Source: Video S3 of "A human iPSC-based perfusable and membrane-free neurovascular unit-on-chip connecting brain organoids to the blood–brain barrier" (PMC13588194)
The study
The authors build a chip in which a slice of human brain organoid sits in an open-top chamber beside a vessel-like channel, separated only by a strip of hydrogel. They culture slices with endothelial cells, brain pericytes (both made from human stem cells), or both.

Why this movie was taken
It is one of five live co-cultures filmed to see how organoid astrocytes respond to the different barrier cell types. This one is probably with pericytes, embedded in the hydrogel, but the file does not say so. The single panel overlays transmitted light (grey) with green: GFP from a virus using the GFAP promoter, marking astrocytes. The virus was added to the organoid before slicing. The dark tissue is the organoid slice; the channel is presumably towards the top (unlabelled). The co-cultures were filmed for 90 h; 47 frames implies roughly 2 h per frame. No clock is printed. Scale bar 500 µm.

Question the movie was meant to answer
How do the organoid slice, its cells and the green astrocyte signal behave over time in the chip?

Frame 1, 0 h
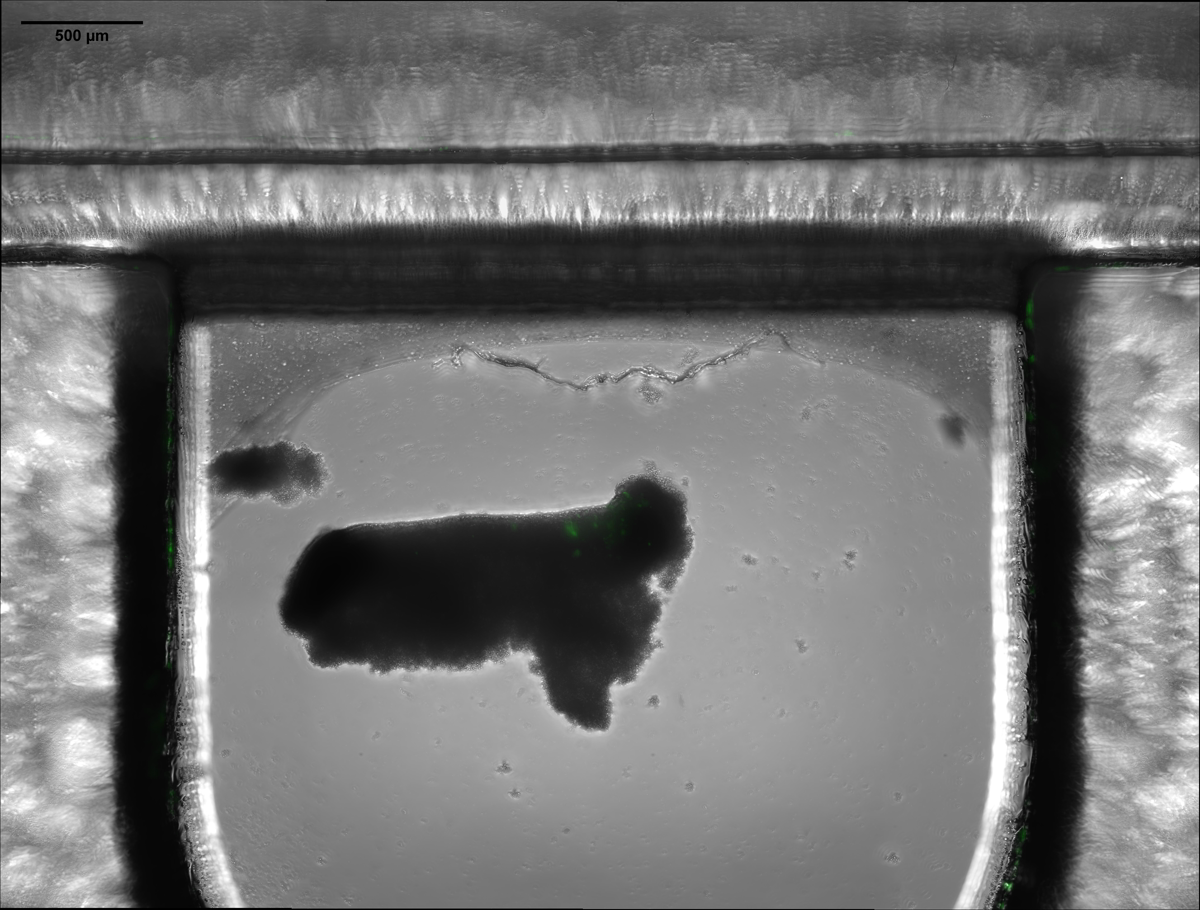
This chip rebuilds the meeting point between brain tissue and small vessels. A human brain organoid slice lies in an open chamber, with a hydrogel strip and then a vessel-like channel presumably beyond it, toward the top. In the brain, astrocytes extend endfeet onto vessels and exchange signals with endothelial cells and pericytes that help maintain the barrier. The film asks whether the organoid's astrocytes switch on, grow or move in response to these neighbours. GFP marks only cells that took up the virus and have an active GFAP promoter; because GFP also takes time to accumulate, brightening alone would not prove that astrocytes are becoming reactive.

At the start, the slice is a compact, opaque mass about 1.7 mm long, with no outgrowth visible at this scale. The edge facing the gel is smooth, while the others are grainy, probably with loosely held or dying cells from slicing. GFP-positive astrocytes appear only as a faint cluster near the lobe closest to the gel, though thick tissue may hide others. A gap of several hundred micrometres separates the slice from the apparent gel edge, where scattered specks could be embedded pericytes. A smaller clump, probably organoid tissue, rests against the side wall. Signal along the plastic walls is probably autofluorescence or scattered light.

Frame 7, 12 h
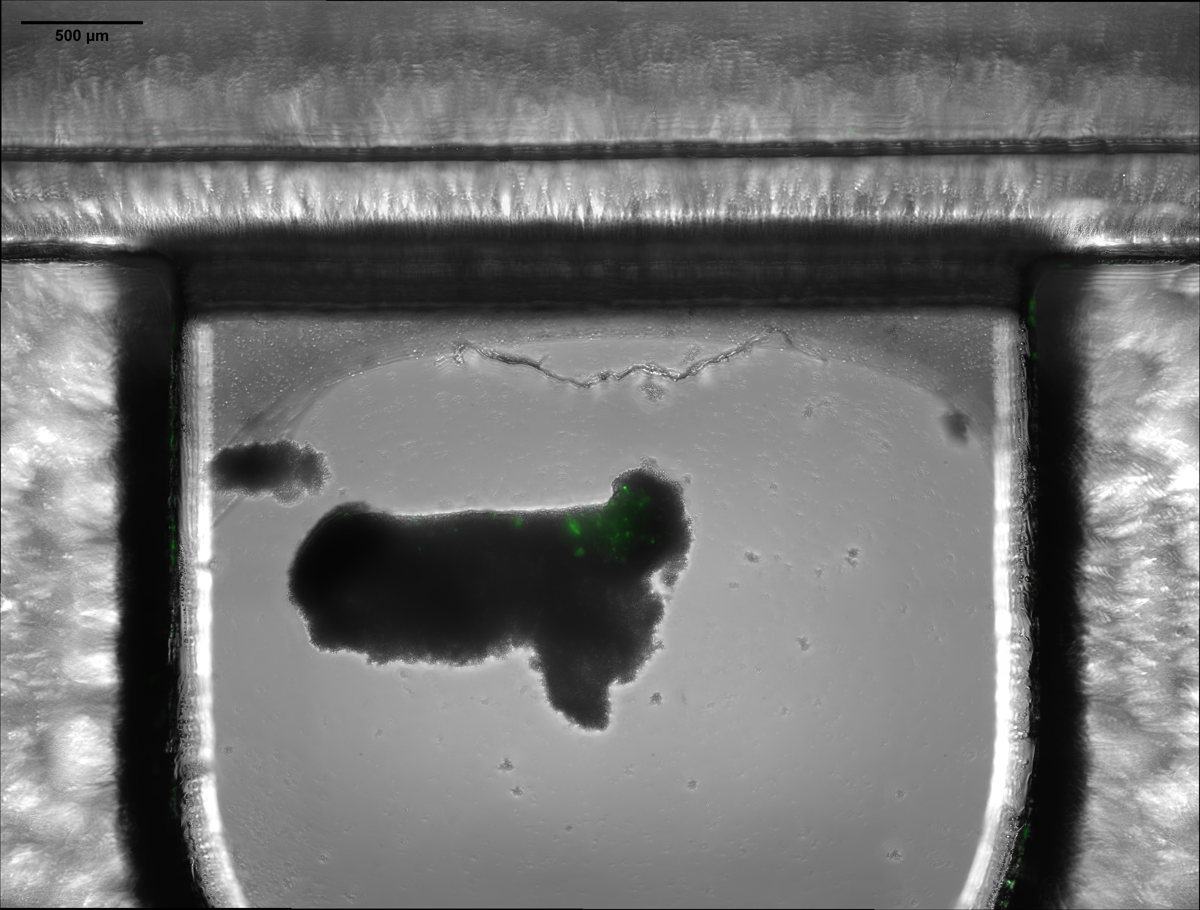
Astrocytes in the lobe nearest the gel are accumulating GFP. The faint cluster brightens gradually, with total signal rising about five-fold, and resolves into many separate spots, with a few more appearing along the gel-facing edge. The brightest spots keep roughly their places within the tissue, so this looks like cells already there filling with reporter rather than astrocytes migrating in. Continued expression after viral delivery could explain it, as could rising GFAP promoter activity. Small movements of the tissue may also bring some cells into better view.

The slice is also reshaping. Its far end, opposite the GFP-rich lobe, becomes rounder, and the corner facing the gel bulges forward by 70-90 µm, while the lower projection barely moves. Freshly cut tissue often rounds up through cell adhesion and actomyosin tension, which probably contributes here, though slight pivoting of a loosely held slice could add to it. No outgrowth crosses the gap, and the specks in the gel show no clear rearrangement, so there is no visible contact with barrier cells yet.

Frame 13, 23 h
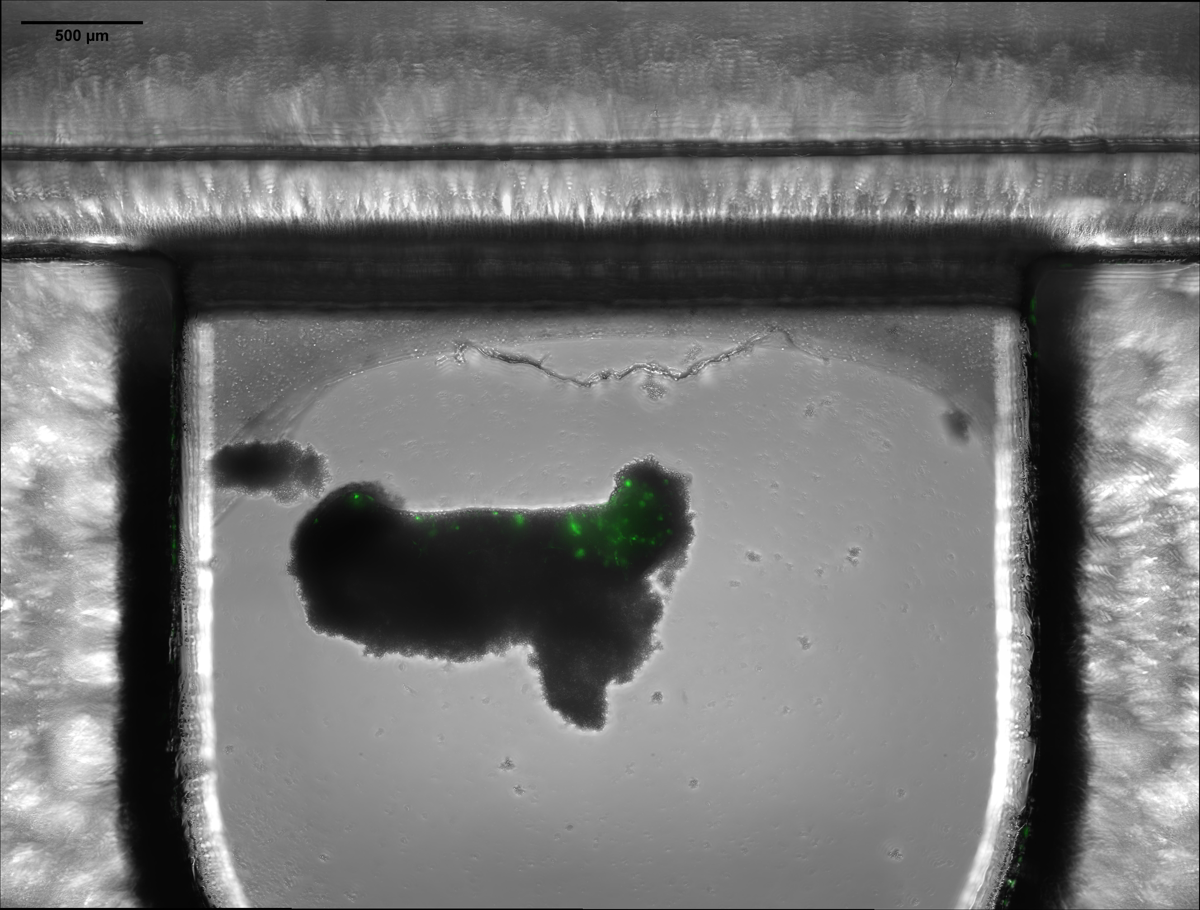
GFP-positive astrocytes now line much of the slice's gel-facing margin. Spots along the smooth edge sharpen gradually, and a new one near the far corner, faint at about 14–16 h, becomes one of the brightest by 23 h. Astrocytes in the original lobe also brighten but keep their arrangement, again favouring reporter build-up in resident cells over migration. This edge pattern could suggest signals from the gel side, but viral access may explain it too. The virus was added before slicing, so the smooth margin may be the organoid's original, better-infected surface and the grainy edges the cut faces.

The far corner pushes forward by about another 80 µm, carrying its bright cell along, and the lobe tip advances about 30 µm. The margin between them stays back, so the edge becomes more saddle-shaped. Uneven bulging or curling of the tissue fits better than rigid pivoting, and curling could also bring that corner cell into view. No processes visibly bridge the gap to the gel.

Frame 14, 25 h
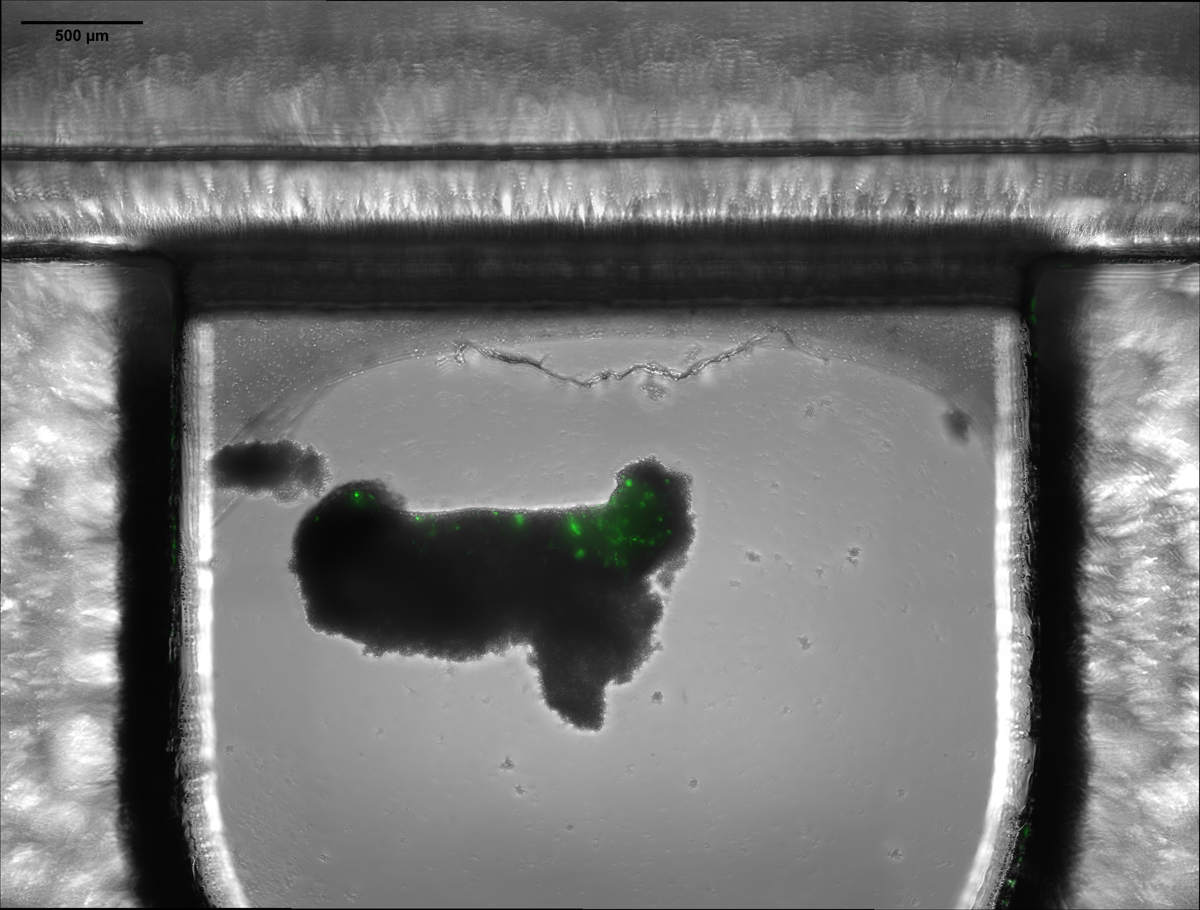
The slice barely changes over these two hours, so neither its reshaping nor its reporter build-up is happening in sudden steps. The far corner creeps toward the gel by at most about 10 µm, close to the limit of what can be measured here, while the lobe tip and the margin between them hold still. That fits slow tissue remodelling, probably through cell adhesion and actomyosin tension, better than a loose slice drifting in the medium.

The GFP-positive astrocytes keep the same arrangement, both in the lobe and along the gel-facing margin. The corner cell looks slightly brighter, but one interval is too short to separate continued GFP accumulation from a small change in focus or depth. No astrocyte visibly leaves the tissue and no process crosses the gap, so any influence from the barrier cells at this stage would have to come through secreted factors rather than contact.

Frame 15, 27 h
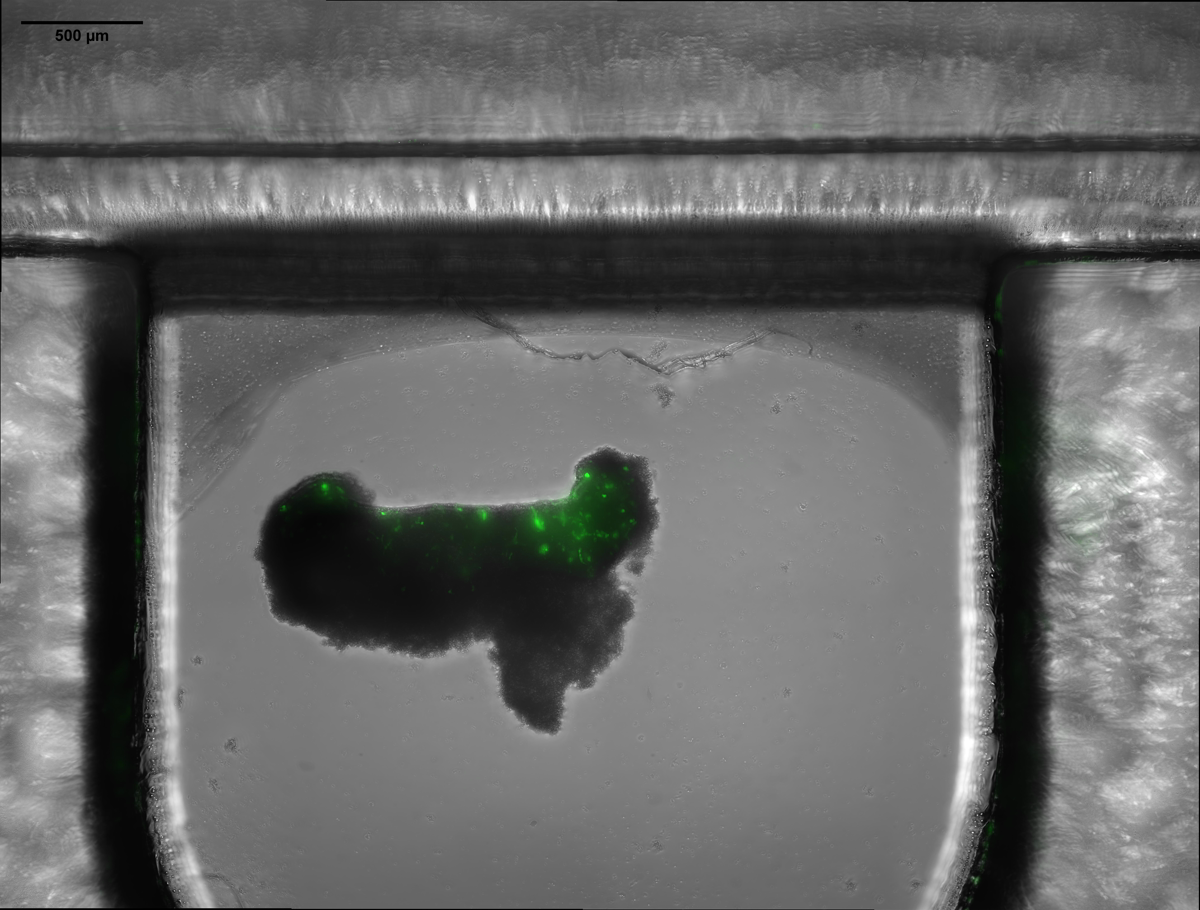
The culture was probably handled here, most likely for a medium change, and this shows which tissue is anchored. The clump against the side wall, a smaller one near the opposite wall and much of the loose debris are gone within one interval, too abruptly for cell migration or death. The thin strand at the gel edge is also displaced, so it is probably a loose film rather than cell outgrowth. The whole chip has shifted in view, but the slice keeps its place between the walls, so it is probably adhering to the floor. It broadens rather than slides: its gel-facing side sits 15-35 µm closer to the gel while the lower projection reaches about 20 µm farther the other way, and the lobe's marked cells draw in slightly toward the middle. The focus also changes at this time point, so some of this may be optical.

The same GFP-positive astrocytes look brighter, and faint signal reaches deeper below the gel-facing margin. Total signal doubles in one step, the plastic also glows slightly more, and all four companion co-cultures brighten at the same time point. Handling or imaging therefore probably makes much of this step, and it is weak evidence for astrocyte activation. No processes bridge the gap.

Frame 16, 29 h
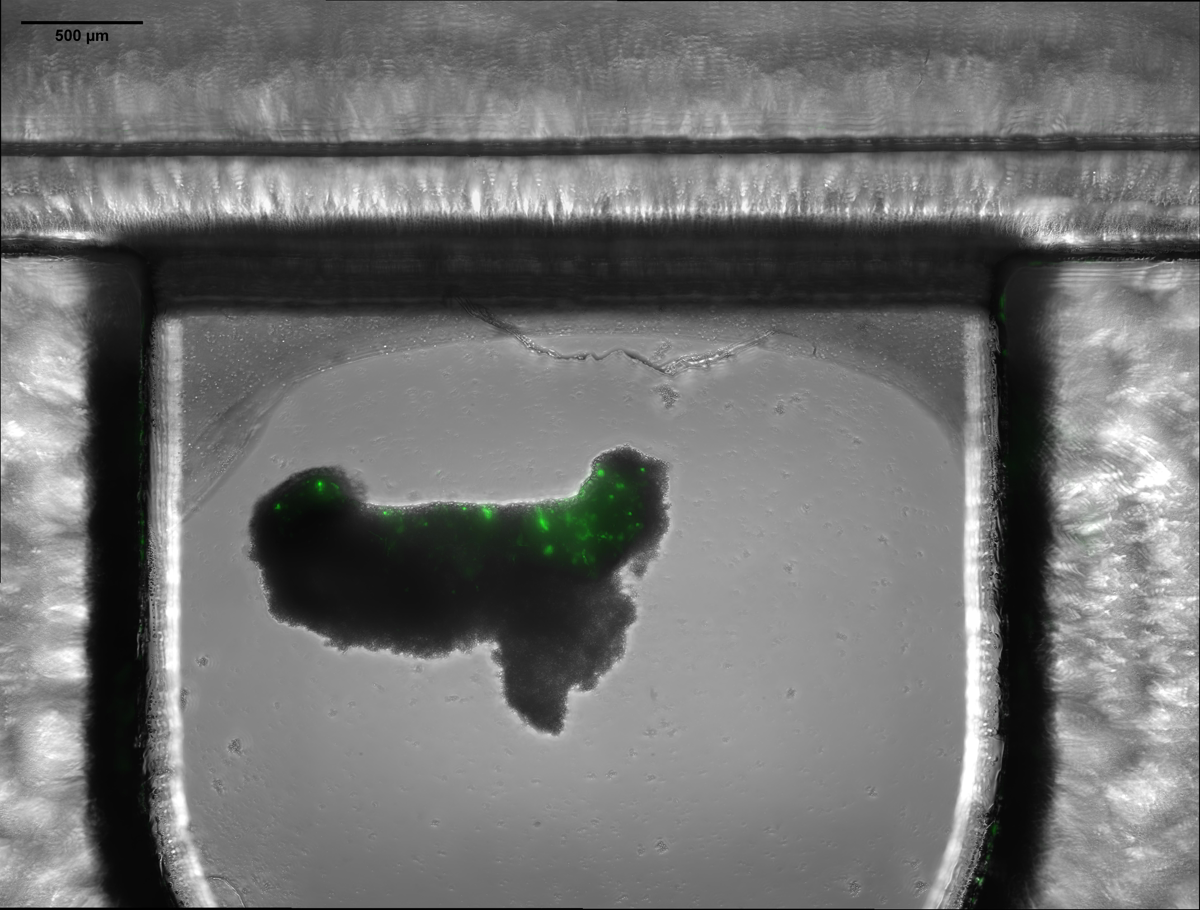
The slice opens out at both ends while its middle stays put, a faster shape change than in the quiet interval before the handling. Allowing for a slight shift of the whole chip, the GFP-rich lobe and the far corner each move outward by roughly 40 µm and carry their marked astrocytes with them, ending wider apart than before the handling. The lower projection and the margin between the ends barely move, so this is bending or spreading of the tissue rather than sliding. Probably only part of the slice is anchored, and its freer ends are relaxing or re-adhering after the disturbance, with cell contractility possibly contributing. A change in tilt could also widen the outline.

Specks on the chamber floor look larger and more irregular than at 27 h, but they looked the same way at 25 h. Focus returning to its earlier plane explains this better than loose cells attaching and spreading. Total GFP falls slightly, by about an eighth, which supports treating the 27 h brightening as partly a handling or imaging step. No process bridges the gap.

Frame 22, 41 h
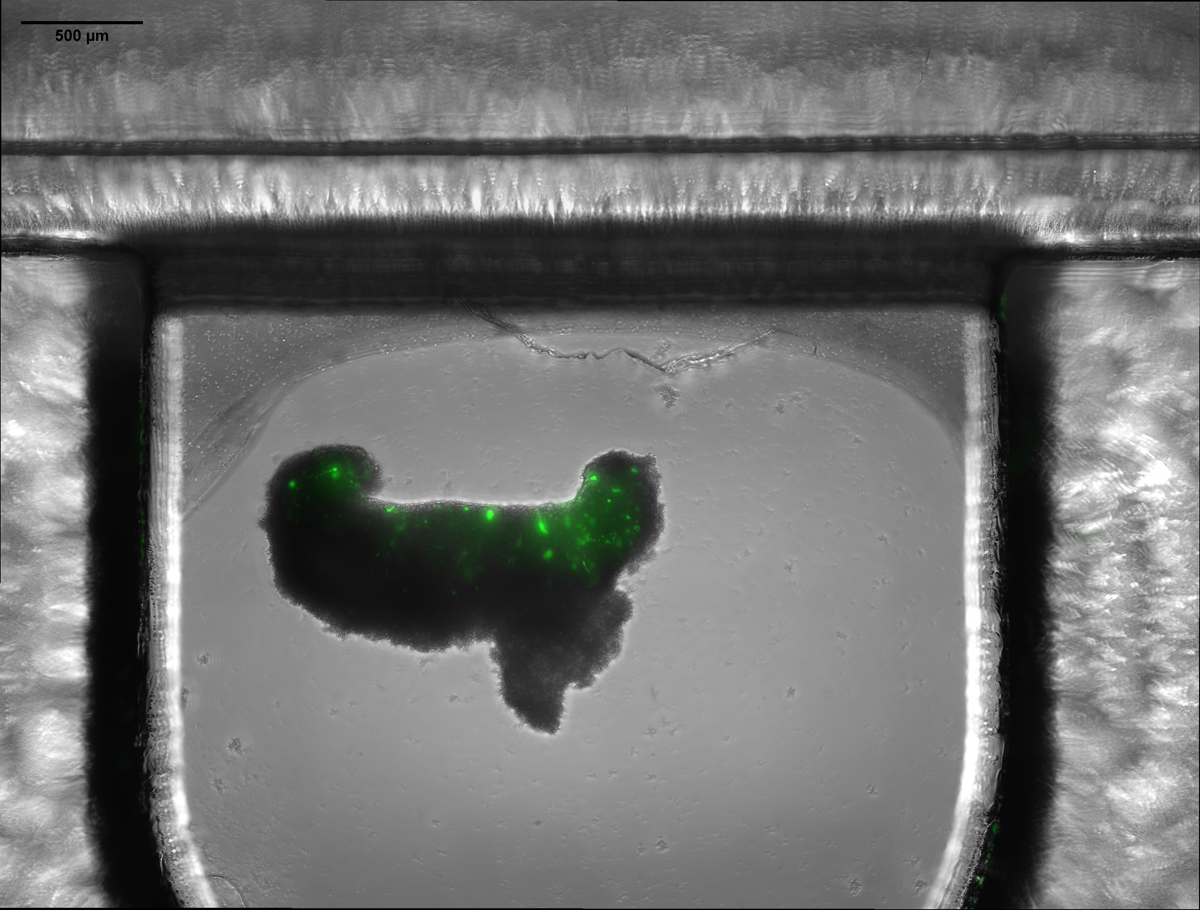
The slice folds in on itself toward its smooth, GFP-rich margin. Over 12 h the far corner curls steadily upward and inward, carrying its two marked astrocytes roughly 80 and 110 µm, while the opposite lobe tips inward by only about 35 µm. The middle margin, lower projection and chip landmarks stay put, so the slice shortens by about 60 µm through bending, not sliding. The outward opening at 29 h was therefore a brief change after handling. Actomyosin tension along the smooth margin, probably the organoid's original surface, could drive this, though expansion of the opposite side would bend it similarly. The corner moves sideways as well as toward the gel and the lobe does not advance, so attraction to the barrier cells is a poor explanation.

GFP-positive astrocytes keep their order and brighten, and by 41 h a thin marked process 80-100 µm long is visible beside the brightest corner cell. It may be filling with reporter, turning into focus or growing. On the outer flank, in the notch below the GFP-rich lobe, a first faint unlabelled strand reaches 150-200 µm onto the chamber floor, probably an early neurite or migrating cell. No processes visibly bridge the gap to the gel.

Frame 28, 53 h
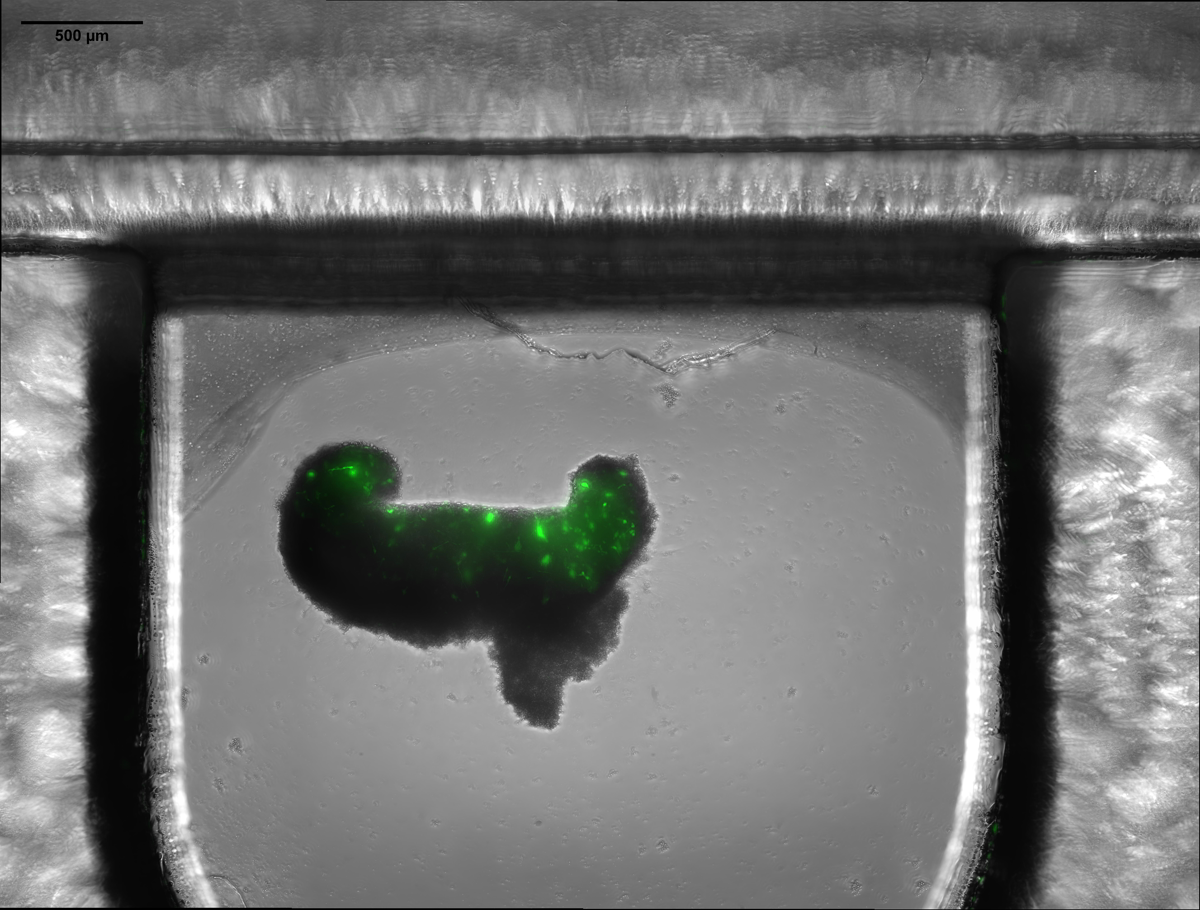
The slice keeps closing on itself and compacting, and unlabelled outgrowth fans out from its outer flank. The far corner curls inward steadily, carrying its two GFP-positive astrocytes roughly 75-85 µm, while the opposite lobe tip draws in by about 35 µm. The middle margin barely moves, so the slice shortens by roughly 110 µm, faster than in the previous interval, and the fold's mouth narrows by about 130 µm. Its outer contour becomes smoother, and the lower projection retracts by about 20 µm. Shrinkage on several sides favours contraction and tighter cell adhesion over expansion of the outer face alone, although curling out of the plane could also shorten the outline.

From about 45-49 h, thin unlabelled strands spread radially from the notch below the GFP-rich lobe, reaching roughly 200 µm by 53 h. They cross floor the slice never covered, so they are probably neurites or migrating cells rather than fibres left behind.

GFP brightens gradually in the lobe and along the smooth margin, and more faint spots appear deeper in the middle. The plastic walls do not brighten noticeably, so reporter build-up in resident astrocytes is likely. The thin process beside the brightest corner cell becomes sharper but holds at about 100 µm and stays inside the tissue. Nothing bridges the gap to the gel.

